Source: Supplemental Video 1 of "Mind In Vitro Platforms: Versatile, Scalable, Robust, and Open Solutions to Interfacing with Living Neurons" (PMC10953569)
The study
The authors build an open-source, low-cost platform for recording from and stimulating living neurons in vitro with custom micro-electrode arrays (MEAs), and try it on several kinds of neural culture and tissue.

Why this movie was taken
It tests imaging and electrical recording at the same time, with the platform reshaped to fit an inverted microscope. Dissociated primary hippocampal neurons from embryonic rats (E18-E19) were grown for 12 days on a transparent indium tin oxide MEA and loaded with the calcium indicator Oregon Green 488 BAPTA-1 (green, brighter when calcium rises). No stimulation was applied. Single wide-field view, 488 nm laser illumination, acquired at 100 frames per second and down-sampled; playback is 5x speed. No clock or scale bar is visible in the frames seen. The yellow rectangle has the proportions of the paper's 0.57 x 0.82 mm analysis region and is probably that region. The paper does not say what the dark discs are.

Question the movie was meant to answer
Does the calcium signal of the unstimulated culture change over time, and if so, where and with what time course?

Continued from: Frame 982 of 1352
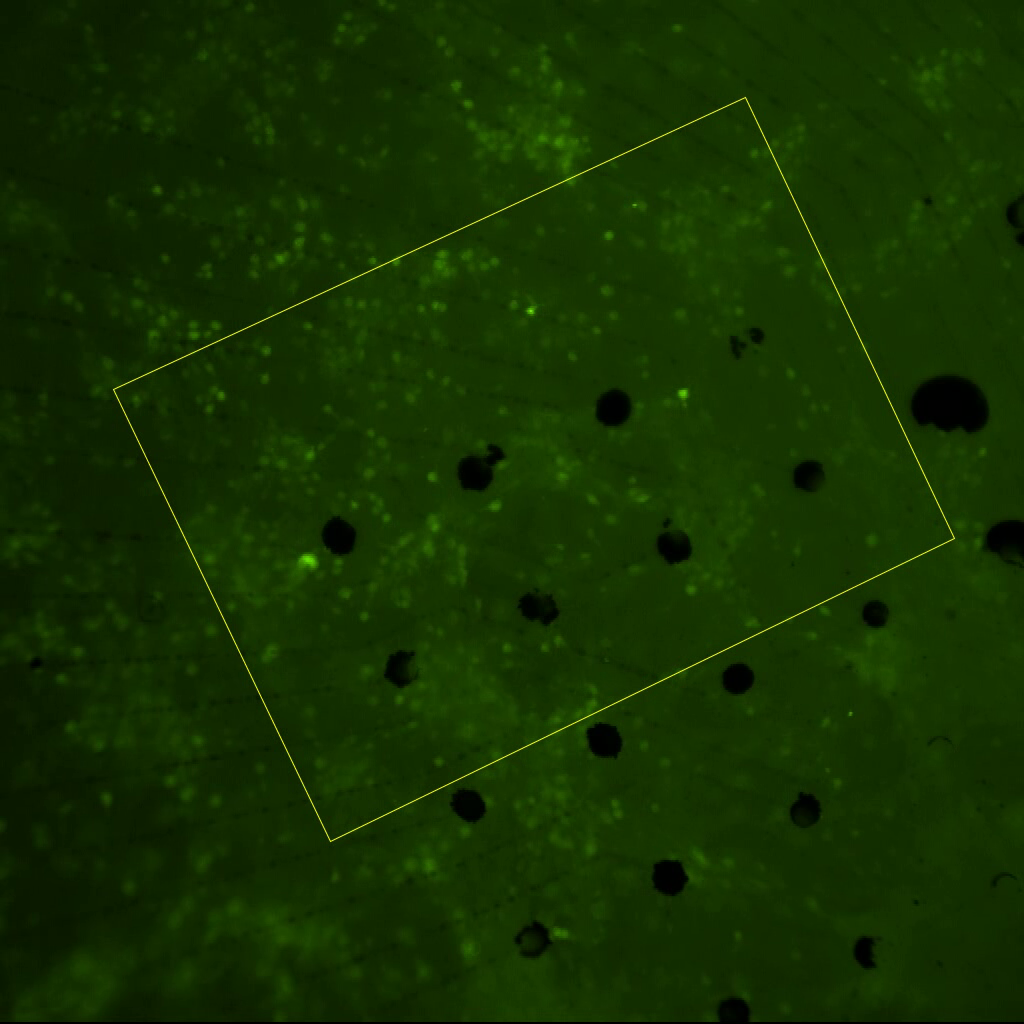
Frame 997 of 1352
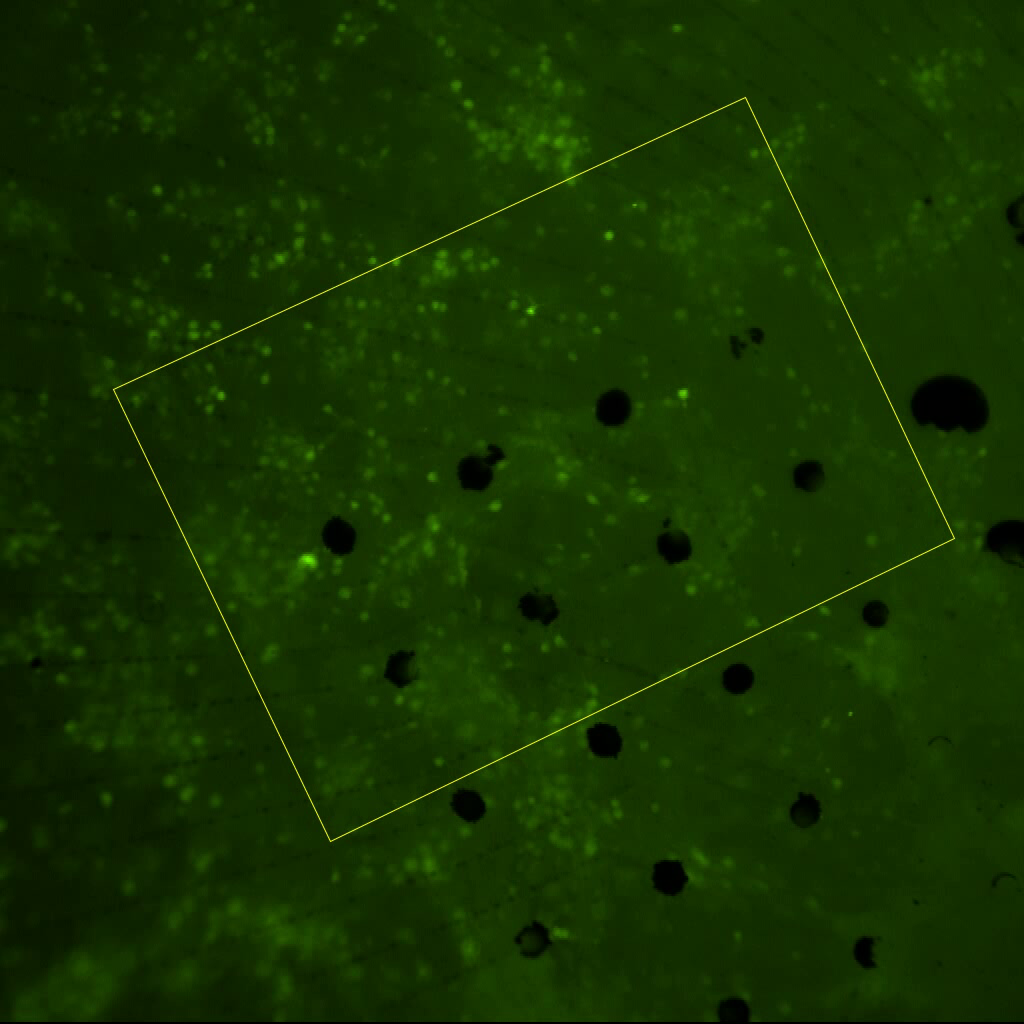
The network fires its fifth burst, ending its longest pause so far: about 290 frames since the fourth began, against roughly 174, 230 and 160 before. Neurons across the field are loading calcium within three frames, peak about three later, and are clearing it by the end, when haze has lost most of its extra signal and somata less. As in the third burst, the rise is uneven: at frame 985, haze around and beyond the electrode rows has made over 60 percent of its rise and the dense clusters farther away less than half, with somata in the same order. The near-repeat of that pattern suggests that firing often reaches the dense clusters last; other cultures have preferred burst initiation zones (PMC6554329). Faster-rising neurites could still contribute.

The long silence was not failed transmission. Yet this is the smallest and briefest burst so far, with a peak about four fifths of the others', although it followed the longest rest. Longer rest therefore did not enlarge it, so synapses refilled by rest cannot alone set burst size. Illumination effects cannot be excluded as a contribution. The still-flat population calcium three frames before suggests abrupt ignition. The isolated soma is recruited again, brightening mostly after the first rise in haze.

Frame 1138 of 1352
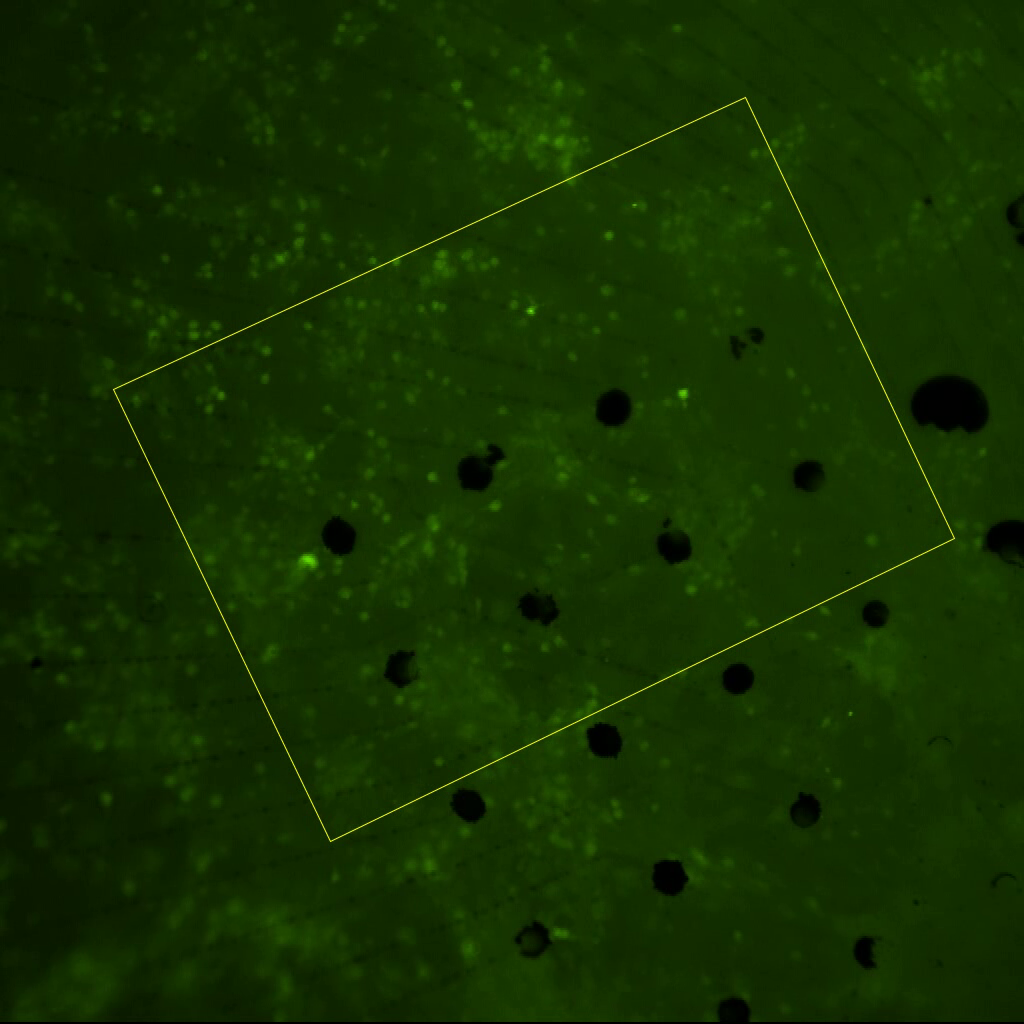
The neurons have cleared the fifth burst's calcium and the network is quiet again. Somata lose most of their remaining extra signal within about 25 to 50 movie frames, then hold nearly steady. The repeatedly recruited isolated soma fades toward its neighbours, while the cell beside the electrode and two other bright spots persist.

The recovery runs much as before, although it started from the smallest burst so far. Over the later part of this quiet the whole field sinks slightly below its level before the burst, by about 2 percent. Such slow, field-wide change is more likely bleaching or illumination drift than falling calcium, so resting glow can be compared only roughly. It gives no sign of calcium overload building up under continued illumination.

No sixth burst is seen. Only about 150 frames have passed since the fifth began, slightly less than the shortest interval so far, so this silence is expected. Synapses and excitability are probably still recovering, or have recovered and await ignition; the dye shows neither. After so small a burst, a short pause would fit recovery that depends on burst size.

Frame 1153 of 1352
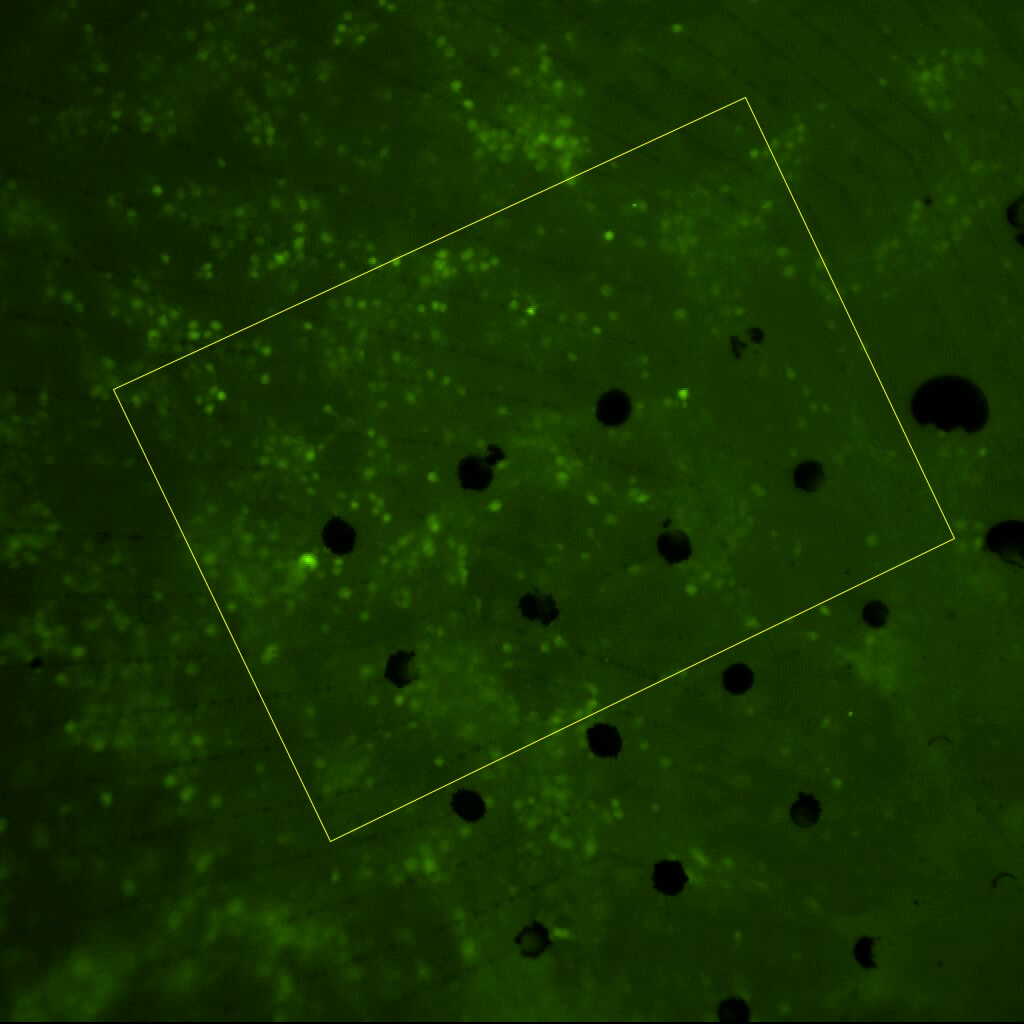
The network fires its sixth burst, only about 155 frames after the fifth began, so its longest pause was followed by its shortest. Neurons in separate clusters are already loading calcium within three frames, and many somata brighten further over the next three to six. Clearance then takes over: haze fades first and furthest, while many somata, including the isolated one, remain above rest. The same cell-rich areas respond. Haze among the electrode rows again reaches its peak marginally sooner than in the dense clusters, but the first frame caught is too near the peak to show an order.

The long pause therefore was not a step in a progressive slowing, which also weakens the case for accumulating light damage. A pattern is emerging instead. The two longest pauses, about 230 and 290 frames, followed the two largest bursts, the second and fourth, and the shortest pause has now followed the smallest, the fifth. This is what recovery from activity-dependent fatigue would produce: a larger burst depletes more vesicles and drives a stronger slow potassium current, so the network takes longer to become ignitable. Five intervals are few, and chance firing probably still adds scatter.

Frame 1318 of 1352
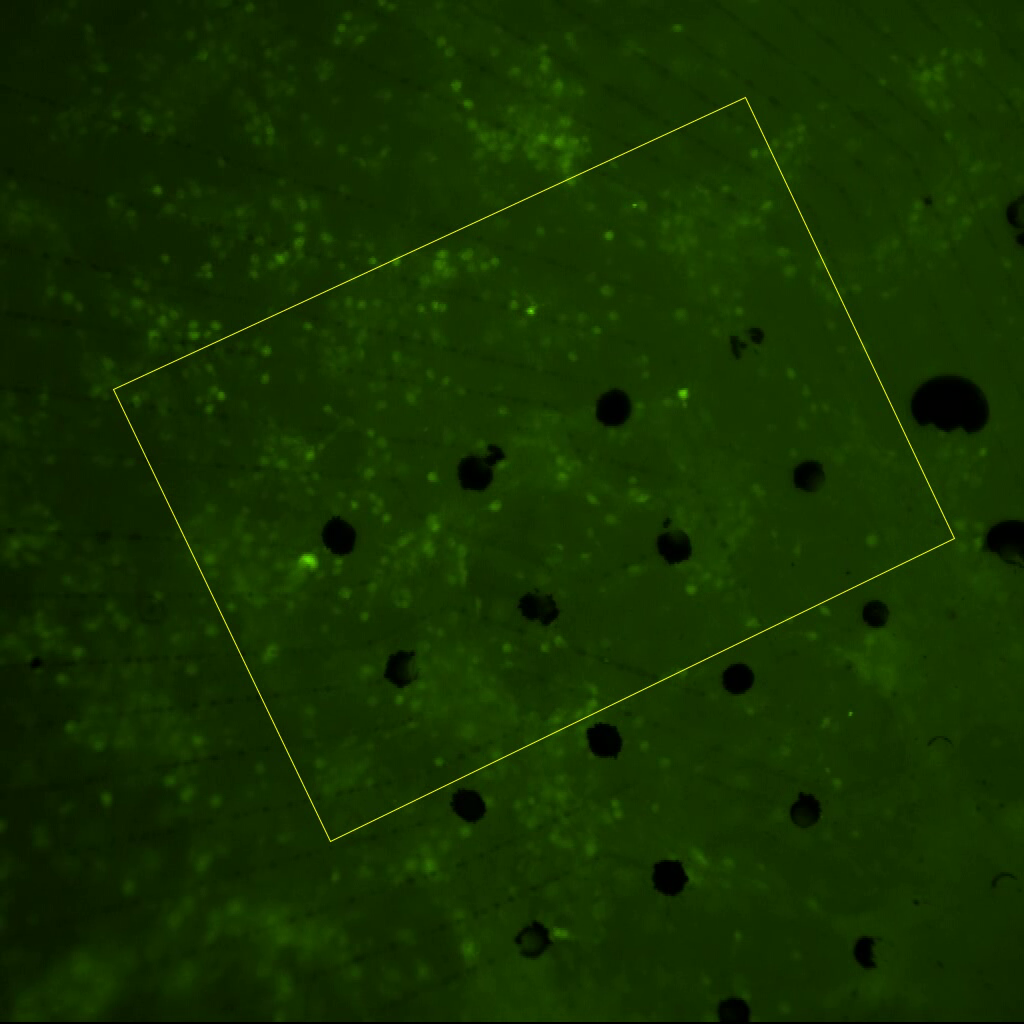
The neurons have cleared the sixth burst's calcium, and the network is quiet again. Somata lose most of their remaining extra signal within about 30 movie frames and dim slightly more over the next 30. The isolated soma fades close to its neighbours once more, while the cell beside the electrode and two other bright spots persist. Six recoveries, after both long and short rests, suggest that calcium extrusion and uptake remain dependable and are not what varies the burst timing.

From about frame 1225 the diffuse glow creeps up by roughly 2 percent, most on the electrode-rich side, while somata do not gain contrast against it. A gradual calcium rise confined to neurites could do this, but the glow has drifted down as slowly before, so illumination or background drift is likelier. It is not good evidence of a build-up toward ignition.

No seventh burst appears about 180 frames after the sixth began. Two somata inside the outlined region's cell-dense end do fire alone, one near frame 1216 and one near 1288, without recruiting their neighbours. The sixth burst was of middling size, so a pause a little longer than after the smallest would fit size-dependent recovery; chance ignition could equally account for it. Longer silences have ended in bursts before, so this one does not indicate failing excitability.

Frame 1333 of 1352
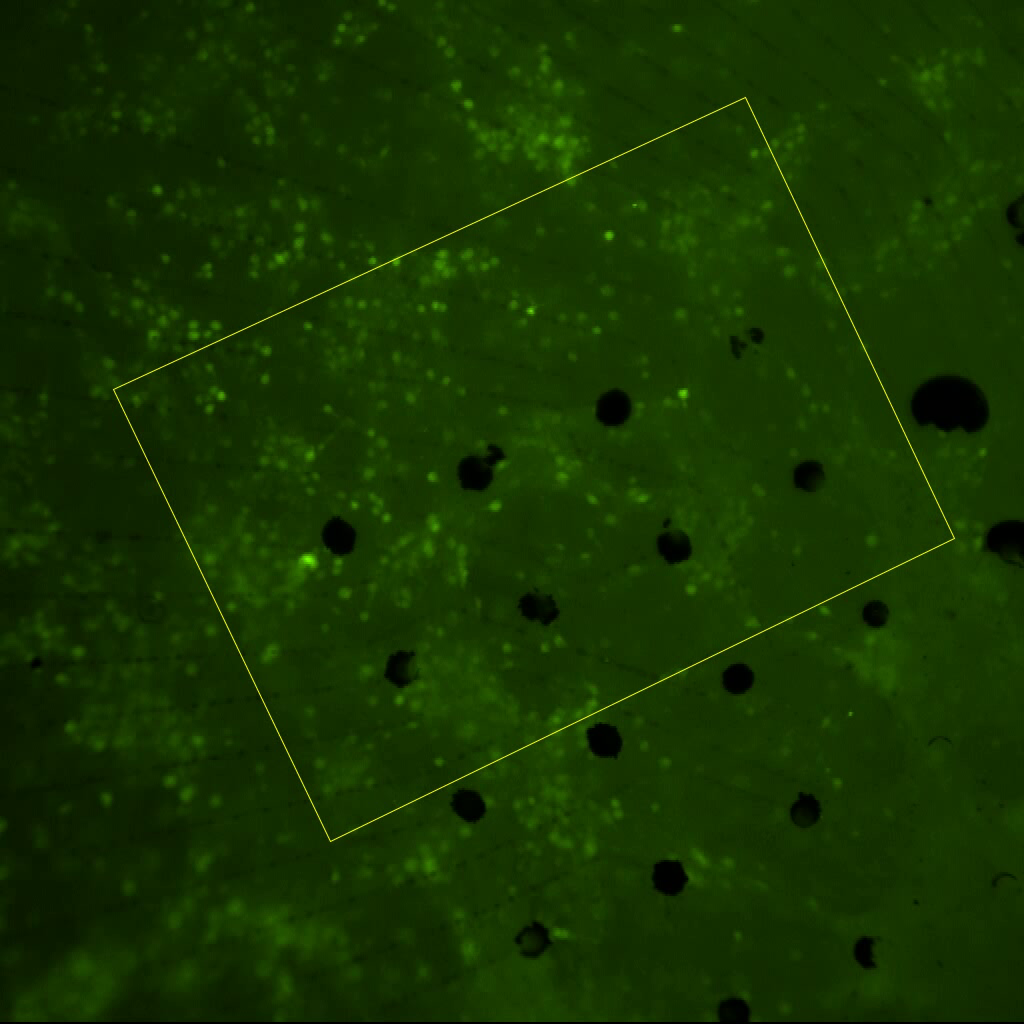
The network fires its seventh burst, about 180 frames after the sixth began, so the last silence was again a pause. Neurons in separate clusters load calcium together within three frames, and many somata brighten further over the next several. By the end clearance dominates: neurite haze has faded visibly while many somata stay well above rest. The isolated soma again brightens after the first rise in haze and is still bright now, the same order as in earlier bursts, which fits slower calcium exchange in cell bodies, though extra spikes there remain possible.

Four of the six intervals now fall between roughly 155 and 180 frames, and two are much longer. The two long ones followed the two largest and longest bursts, and the sixth burst, of middling size, was followed by a middling pause. Timing therefore looks less like pure chance than like recovery from whatever each burst used up, probably releasable vesicles, or slow potassium current that must fade. In cultured hippocampal networks, bursts are followed by a long refractory period attributed to vesicle depletion (PMC4446271). Recurrent synapses still recruit the same cell-rich areas, so the unstimulated culture shows no sign of losing its ability to burst.

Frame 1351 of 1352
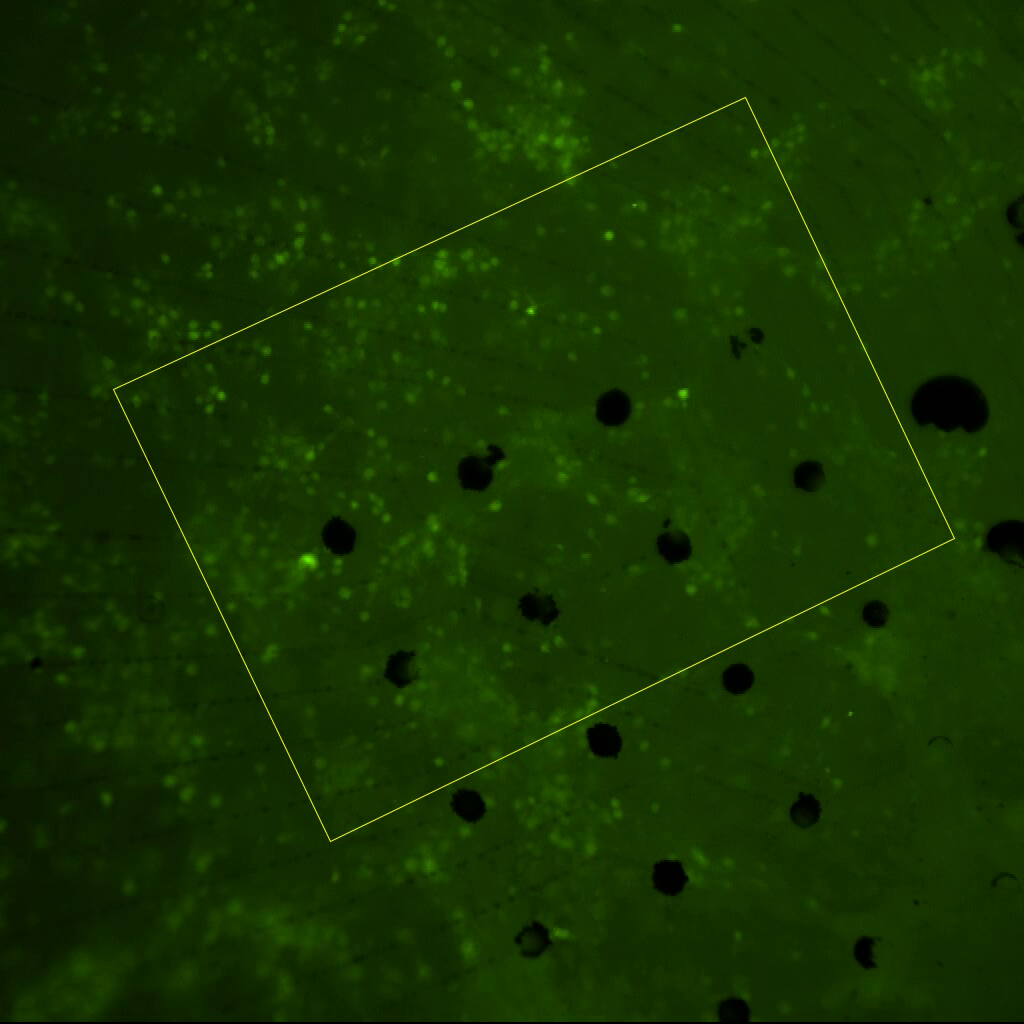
The neurons are still clearing the seventh burst's calcium as the movie ends. Somata across the field, including the isolated one, dim gradually over these 18 frames. Many still stand out in clusters, so somatic recovery is probably incomplete. No cluster brightens again, which suggests that firing has stopped or is too sparse to offset extrusion and uptake. The cell beside the electrode dims along with its neighbours but remains bright: it took part in this burst as in the others, on top of a high resting glow.

Across the movie, then, the unstimulated culture alternates between quiet and seven network-wide bursts, at intervals of about 155 to 290 frames. Each rises within a few frames and decays over tens, mainly in cell-rich areas. Bursts differ in size and length, and the larger ones were followed by longer pauses. Recurrent excitation followed by a loss of excitability that outlasts larger bursts is the likely cycle. A few neurons also fire alone between bursts without igniting the rest. Calcium imaging alone cannot show which cells ignite a burst, or whether synaptic depression, potassium currents or inhibition end it; simultaneous electrode recordings could time the underlying spikes more precisely.

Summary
These hippocampal neurons have probably wired themselves into a recurrent excitatory network that alternates between quiet and collective firing without stimulation. The culture rested through frame 127, then fired seven network-wide bursts, first visible near frames 130, 304, 535, 694, 985, 1141 and 1321. Intervals were about 174, 231, 159, 291, 156 and 180 frames; the real time per frame is not certain. In each burst, separate clusters of neurons loaded calcium within a few frames, probably through voltage-gated channels opened by spike volleys. Extrusion and uptake then cleared it over tens of frames. Much the same cells answered every time, but the bursts differed: the second and fourth were the longest and largest, the fifth the smallest. The two longest pauses followed the two largest bursts and the shortest followed the smallest, so recovery from synaptic depression or slow potassium currents probably sets much of the timing; the dye cannot separate these, or exclude inhibition and chance. A few somata also fired alone between bursts without igniting the network. Bursting did not fail or progressively slow. The glow at rest drifted down by roughly a tenth, then slightly up after frame 1225, probably from bleaching and illumination drift, so absolute resting calcium cannot be compared across the movie.

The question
Yes, the calcium signal changes over time. Neurons brighten almost field-wide, by about 8 to 12 percent of the whole-field signal, mainly in cell-rich clusters and the neurite haze around them, inside and outside the outlined region, while sparse patches change little. Haze peaks within three to six frames and usually loses half its rise in about 6 to 18; somata peak a few frames later and stay above rest for 30 or more. In the third and fifth bursts, tissue around and beyond the electrode rows rose slightly ahead of the dense clusters farther away. Ignition sites, true spread speed and spike counts remain unresolved.

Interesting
1. Larger bursts were followed by longer pauses (correlation about 0.95 over six pairs), whereas longer rests did not produce larger bursts. This suggests fatigue that scales with activity, such as vesicle depletion or a slow afterhyperpolarization. Low to moderate confidence, with so few bursts. Hours of electrode recording, and stimuli at set delays after bursts of different size, would test it.

2. Neurite haze fills before somata and empties before them in every burst. Thin neurites may exchange calcium faster, as dendrites of cultured hippocampal neurons respond sooner than the soma (PMC9795003). Moderate confidence in the order, lower in the cause, because out-of-focus light and extra somatic spikes could mimic it. Confocal imaging of sparsely filled neurons with a faster, lower-affinity dye, alongside spike recording, would separate these.

3. One soma just outside the outlined region fired alone several times before the first burst and again near frames 508 and 943, before the third and fifth. It could be an early-firing cell that helps ignition, or one whose firing is irrelevant to it, since 27 or more frames separate these events from the bursts. Low confidence for a causal role. Stimulating or silencing that cell alone would tell.

4. The bright cell beside an electrode responds to every burst, by 13 to 18 percent, proportionally less than its neighbours; display saturation may hide some of its rise. It is probably a heavily loaded neuron, or one with raised calcium. Two other bright spots show no clear burst response and may be unhealthy, non-neuronal or debris. A ratiometric dye, a viability stain and cell-type markers would distinguish them.

